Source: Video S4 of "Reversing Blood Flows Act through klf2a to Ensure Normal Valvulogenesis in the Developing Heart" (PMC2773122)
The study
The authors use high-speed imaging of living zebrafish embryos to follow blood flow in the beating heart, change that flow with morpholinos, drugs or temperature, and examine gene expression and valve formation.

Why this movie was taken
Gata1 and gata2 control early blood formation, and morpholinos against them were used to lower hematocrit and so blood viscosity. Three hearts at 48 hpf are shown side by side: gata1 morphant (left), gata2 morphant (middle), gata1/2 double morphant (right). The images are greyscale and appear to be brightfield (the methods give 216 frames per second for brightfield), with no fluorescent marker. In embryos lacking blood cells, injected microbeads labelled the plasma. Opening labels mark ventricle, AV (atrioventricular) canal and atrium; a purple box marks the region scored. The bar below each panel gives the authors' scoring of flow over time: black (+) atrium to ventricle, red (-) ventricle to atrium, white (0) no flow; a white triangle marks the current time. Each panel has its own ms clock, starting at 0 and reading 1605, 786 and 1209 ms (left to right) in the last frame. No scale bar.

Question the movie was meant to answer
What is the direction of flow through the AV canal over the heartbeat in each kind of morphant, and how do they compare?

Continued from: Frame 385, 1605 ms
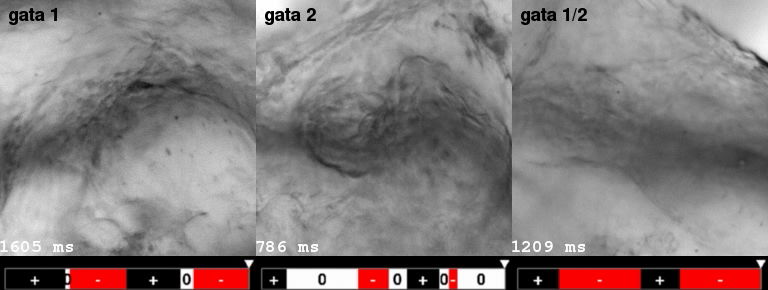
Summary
Each heart is a two-chambered pump. The atrium fills the ventricle through an AV canal without mature leaflets, so flow direction depends on chamber pressure and on how well squeezed canal muscle and cushions seal. The gata2 heart beats about every 465 ms. Its atrium fills the ventricle until about 80 ms, then the ventricle contracts behind a pleated canal plug with no flow scored, while dark clumps, probably blood cells, enter the atrium from the veins. Flow reverses at about 310-410 ms as the plug loosens and the atrium swells. The ventricle then lengthens behind a closed canal and refills, with only a brief leak (about 606-631 ms) before the next no-flow phase. The gata1 heart cycles about every 800 ms: slow atrial emptying and ventricular filling take about 400 ms, then the ventricle narrows as the atrium refills, with long reversals from about 430 and 1240 ms. The double morphant cycles about every 605 ms. Flow reverses from about 205 and 800 ms while its ventricular end draws in slowly.

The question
All three hearts alternate forward and backward flow, in different proportions. By the scoring bars, gata1 is about 47% forward, 46% reversed and 7% no flow. Gata2 is about 23%, 16% and 60%, though its record does not cover whole beats. The double morphant is about one-third forward and two-thirds reversed, with no scored pause. The same study's wild-type movie at 48-55 hpf is scored about one-third forward, 38% reversed and 29% none, so gata2 spends less time in reversal than this control heart, and the other two spend more. These are fractions of time, not of volume. Tracers support the scored direction: gata1 specks run toward the canal at 54-205, 250-310, 830-920 and 1030-1080 ms and into the atrium at 486-520, 655-770 and 1427-1595 ms, and two specks in the double morphant stop and turn back at about 600-614 ms. In gata2, AV direction rests on wall motion and the scoring. One heart each prevents attributing the differences to hematocrit.

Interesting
1. Crowded canal tissue accompanies no flow in gata2 (195-245 ms) but reversal, with specks entering the atrium, in gata1 (1391-1536 ms). Tissue may gather without sealing, perhaps because of cushion size or the timing of canal contraction. Moderately sure, since walls overlap. Test with optical sections of labelled endocardium and myocardium, plus tracked beads.

2. The gata2 ventricle lengthens by about a third at 395-464 ms, before forward flow is scored, but becomes shallower, so its volume probably changes little. Muscle relaxation and recoil may reset its shape behind a closed canal, ready for filling. Fairly sure of the shape change, unsure of volume and cause. Test with three-dimensional wall imaging plus calcium and flow, then slow relaxation with a drug.

3. Beat period differs among hearts, yet time in reversal does not follow it: the slowest, gata1, reverses for less of its record than the double morphant. The wild-type heart is scored with two reversals per beat, before and after a pause; gata2 has the early one in only one of two beats, while gata1 and the double have one long reversal. The canal seal that splits reversal in two may be what differs. The timing is clear by the scoring, but generality is uncertain. Test by pacing many morphants and controls at matched rates and temperatures, with red cells restored in some.

